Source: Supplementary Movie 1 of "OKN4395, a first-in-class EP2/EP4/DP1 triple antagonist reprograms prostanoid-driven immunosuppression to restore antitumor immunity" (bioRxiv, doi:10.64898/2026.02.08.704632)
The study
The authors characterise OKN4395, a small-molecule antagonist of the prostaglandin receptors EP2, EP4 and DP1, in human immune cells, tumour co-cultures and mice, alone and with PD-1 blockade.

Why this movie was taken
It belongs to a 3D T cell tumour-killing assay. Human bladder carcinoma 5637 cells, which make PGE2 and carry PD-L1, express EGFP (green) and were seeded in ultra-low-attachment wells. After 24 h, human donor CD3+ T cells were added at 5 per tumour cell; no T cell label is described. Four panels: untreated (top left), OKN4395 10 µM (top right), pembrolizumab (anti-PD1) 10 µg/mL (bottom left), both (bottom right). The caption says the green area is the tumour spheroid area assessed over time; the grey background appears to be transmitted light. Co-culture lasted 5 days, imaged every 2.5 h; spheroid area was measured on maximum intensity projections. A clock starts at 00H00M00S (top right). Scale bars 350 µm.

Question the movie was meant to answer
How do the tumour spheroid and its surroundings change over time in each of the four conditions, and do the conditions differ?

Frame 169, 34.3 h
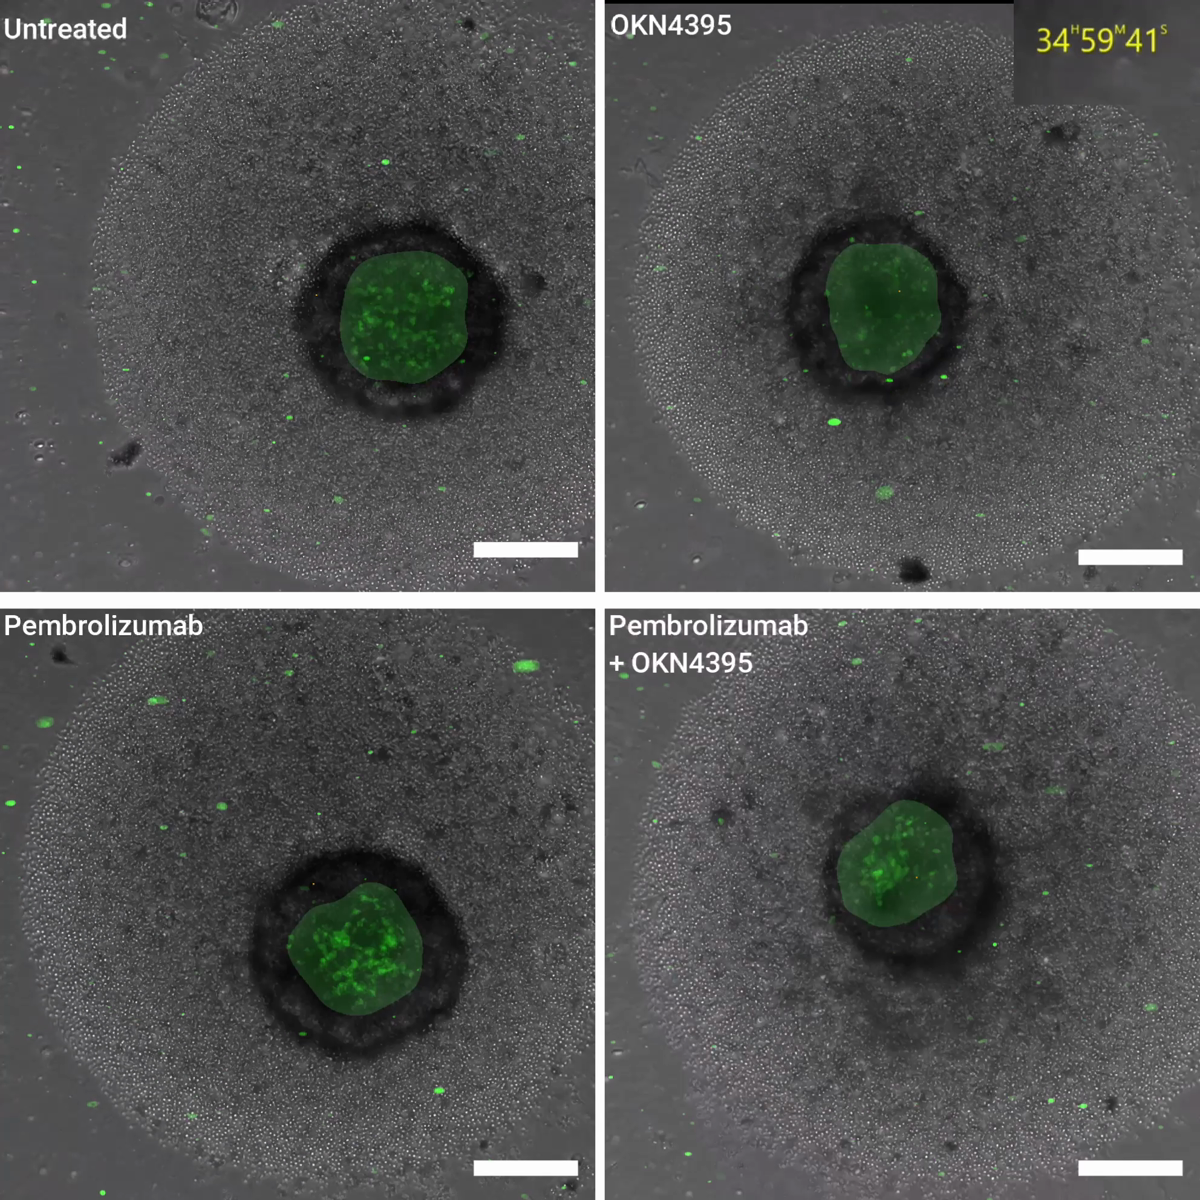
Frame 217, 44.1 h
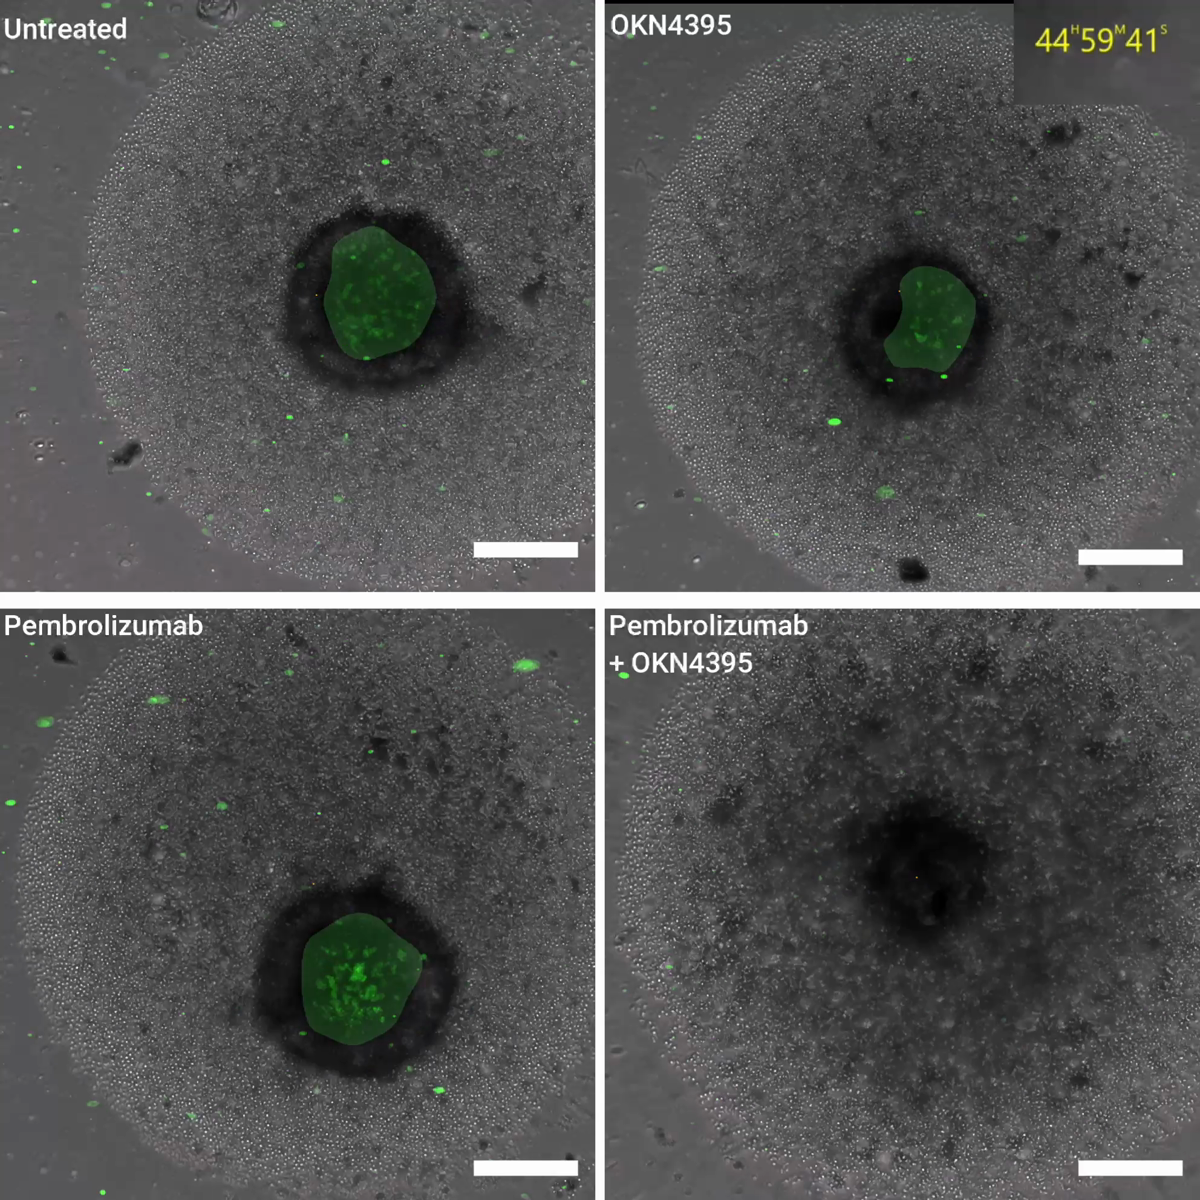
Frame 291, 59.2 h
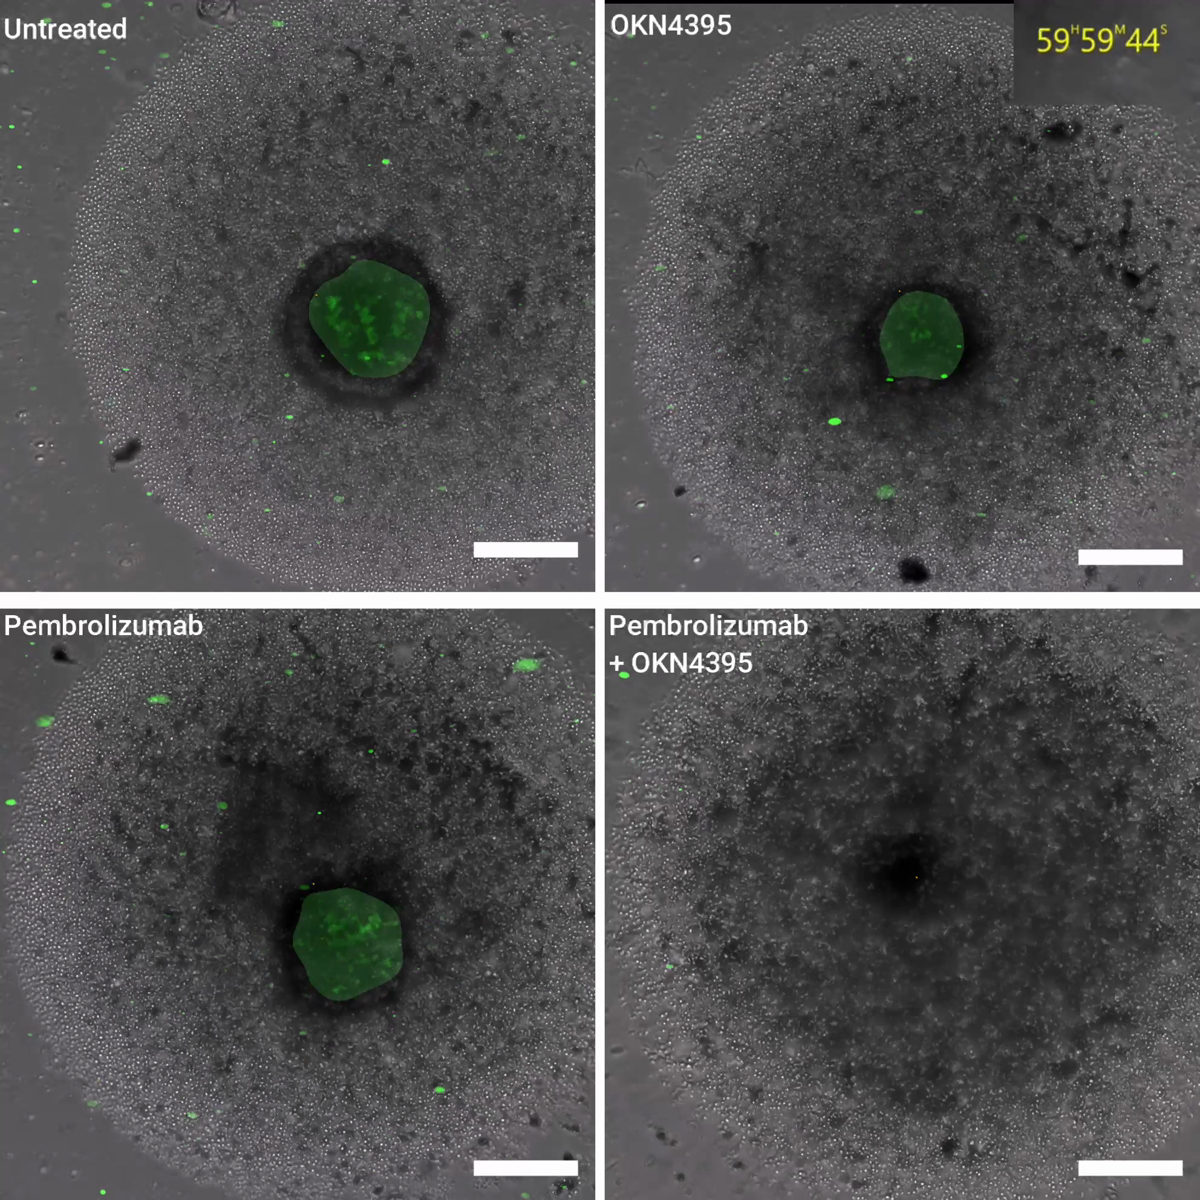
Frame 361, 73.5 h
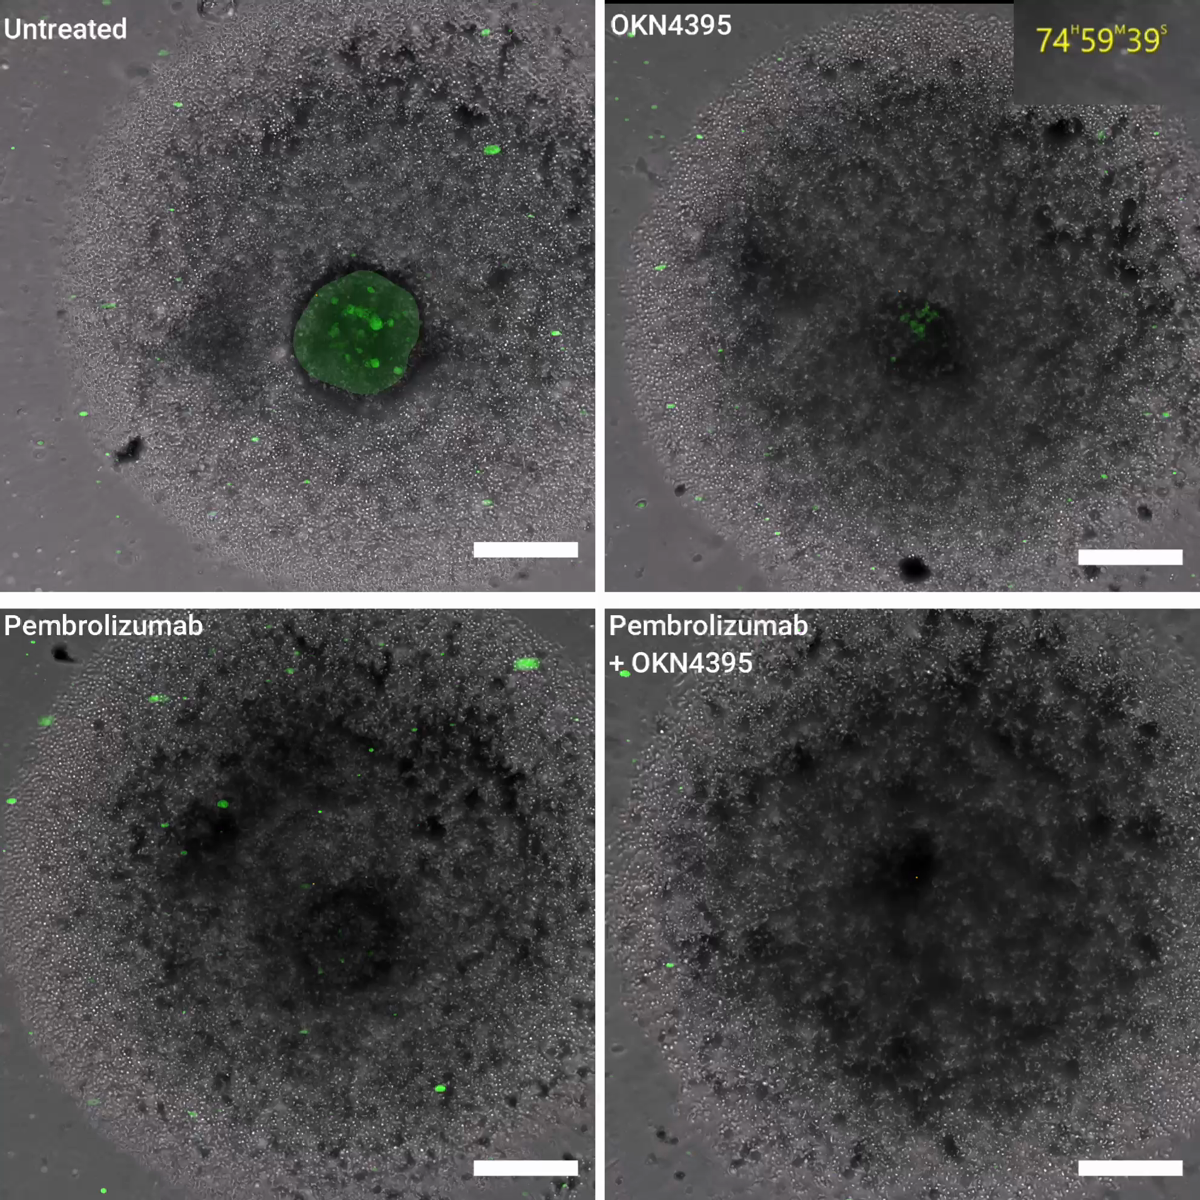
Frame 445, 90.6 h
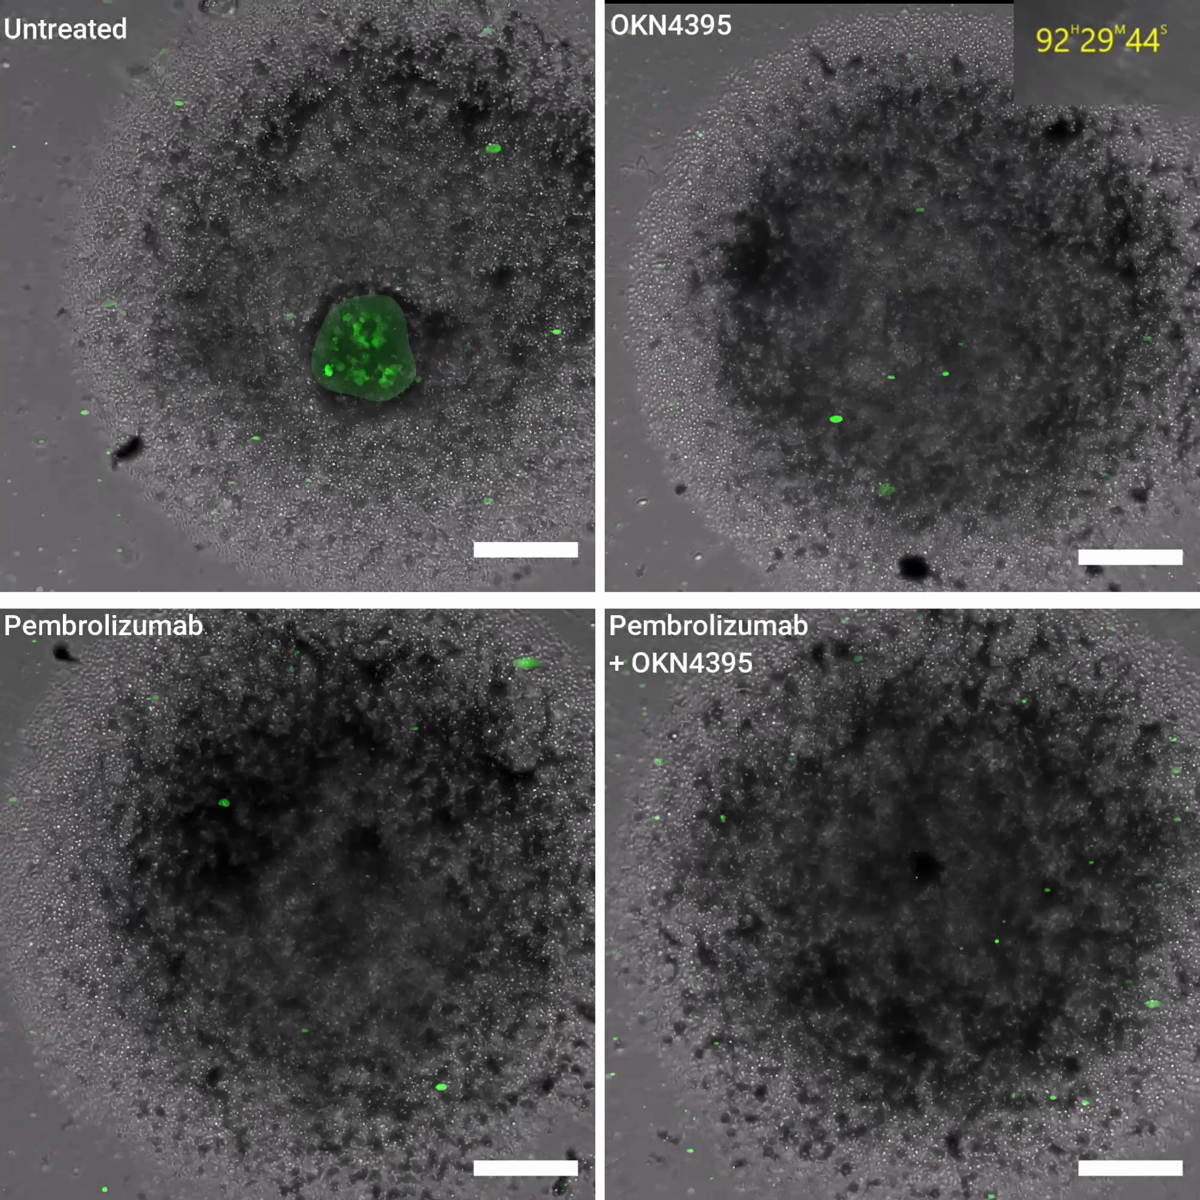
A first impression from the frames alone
A dark, largely EGFP-negative shell leaves the tumour as one coherent mass on one side. Seen: instead of wearing away evenly, the dark rim comes off as a single mass beside the tumour within one or two imaging intervals, leaving a rounded EGFP body little reduced in area. It happens without drug too, about 12 h later. Inference: T cells and dead tumour cells may cohere into a cap that loses adhesion to the living core. Shedding could expose new targets or remove engaged T cells. With pembrolizumab, EGFP area is lost within about 20 h; the untreated core survives more than 50 h after shedding, so shedding alone does not seem to doom the tumour.

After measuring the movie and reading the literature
Dark cap slides off two T-cell-attacked tumour spheroids
In two of four tumour balls cultured with T cells, a dark clump moved out to one side of the ball within one or two 2.5-hour intervals and then spread into the surrounding cells, while most of the ball and a thinner rim stayed behind; what the clump is made of was not tested.

The tests that would say what this is (a T cell label, a death dye, z-stacks) do not exist for this movie, so cause and composition stay untested.

Every spheroid acquires a dark rim within 2.5 h of T cell co-culture. The first reader saw the rim leave as a lump in two wells. A lump does appear, in 2 of 4 wells, one well per condition. With pembrolizumab it appears between 50 and 52.5 h at the upper left and grows to 55 h; without drug, at 65 h on the left. In a drift-corrected test over 114 intervals, these are the outliers: 0.90 and 0.71 against at most 0.27 for any unrelated interval. The ground was ordinary T cell lawn before, fixed debris did not move, and the spheroid moved only 6-12 px. The same test speaks against a general rule: OKN4395 shows no such event and the combination only darkens gradually on one side. So neither drug nor fast killing is tied to it.

The claim also needs trimming in the two positive wells. The shell does not leave as a whole: a dark rim remains all round, and about a fifth of the darkness within 95 px is lost. That figure does not balance with the mass under pembrolizumab, and the untreated spheroid loses as much later with no visible mass. The untreated rim had been wearing down for a day, and both wells bulge beforehand. The mass then spreads and fades. Gradual erosion and a one-sided slip both occur.

'EGFP-negative' says little. In all four wells the rim lies where EGFP was bright at time 0 and mostly vanished from the display within 2.5 h, hard to read as killing, and the green fill is an analysis mask. The pembrolizumab 'loss' at 72.5 h is that mask falling from 6,870 px to nothing in one interval while a dark body with green specks remains. One well each cannot show whether shedding dooms or spares a tumour.

I favour a loose cap of T cells and dead tumour cells slipping down the round well (about 55%); a pure T cell cluster is the main rival (25%), and rolling in place is not excluded. The paper reports only mean spheroid area (Fig. 4F; text). A loosely held rim of dead cells and CAR T cells around a live core, removed by tilting, is known (PMC8744335). What is left as new is release without tilting, on one side, seen twice: a modest extension.

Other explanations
1) Pre-existing T cell pile uncovered when the spheroid rolled away: about 10%. Against: ordinary lawn before, centroid shift only 6-12 px, in U towards the mass. For: a pile hidden under or above the spheroid is not excluded, and rolling in place is unresolved (EGFP texture match r 0.31 and 0.36 at the events, at the low end of the 0.3-0.5 of other P and U intervals), so slight support for rolling cannot be dismissed.
2) Activated T cell cluster formed on the surface and left, with no tumour material: about 25%. For: dark clusters later grow in all four lawns. Against: appears as a dense mass touching the rim within an interval or two.
3) Living tumour cortex whose EGFP is hidden by T cells or by mask/display clipping: about 10%. For: the rim occupies space that was EGFP-bright at time 0 in all 4 wells. Against: green excess in the mass is about 0 clear of the spheroid, though clipping could hide dim EGFP.
4) Stage jump, focus or splice: under 5% (footprint stays dark for many images).

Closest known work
NEAREST: PMC8744335 (opened passages): CAR T cells on spheroids; live cells stay in the core, dead cells lie at the periphery, bound CAR T cells enlarge the apparent spheroid, loosely bound dead cells spread at about 10 degrees of tilt and are flushed away above 20. Same: a removable rim of T cells and dead cells around a live core. Left as new: release without tilting, on one side, within an interval or two, in 2 of 4 wells; in our movie the identity of the rim is not shown.
PMC7669268 (opened passages): CTLs accumulate at the tumouroid edge by chemokine signalling; collagen gel, no departure described there.
PMC6143661 (opened passages): activated CD8 T cells form LFA-1/ICAM-1 clusters; no shedding.
PMC10047333 (opened passages): NK cells plus BV6 decompose GFP spheroids, daily images; no shell shedding in the passages read.
PMC12520373 (opened passages): NK/spheroid time-lapse by PI; no shedding in the passages read.
PMC5951939, PMC11763756 (keyword passages only): no matching description.

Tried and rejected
Stage jump and splice: rejected. Translation: rejected for the two events; it does explain many large dark changes in fixed coordinates before 35 h, and the spheroid-centred test removes it. Shedding in all four wells, graded by drug: rejected (OKN4395 negative, combination gradual only), although plumes can be seen by eye and asymmetry close to the rim rises a little in OKN4395 (0.10 to 0.18). Rotation by EGFP texture: inconclusive. OD budget to show the whole shell relocates: failed. One tracking script failed and was rerun. Ten searches of titles and abstracts found no report of spontaneous one-sided shedding.

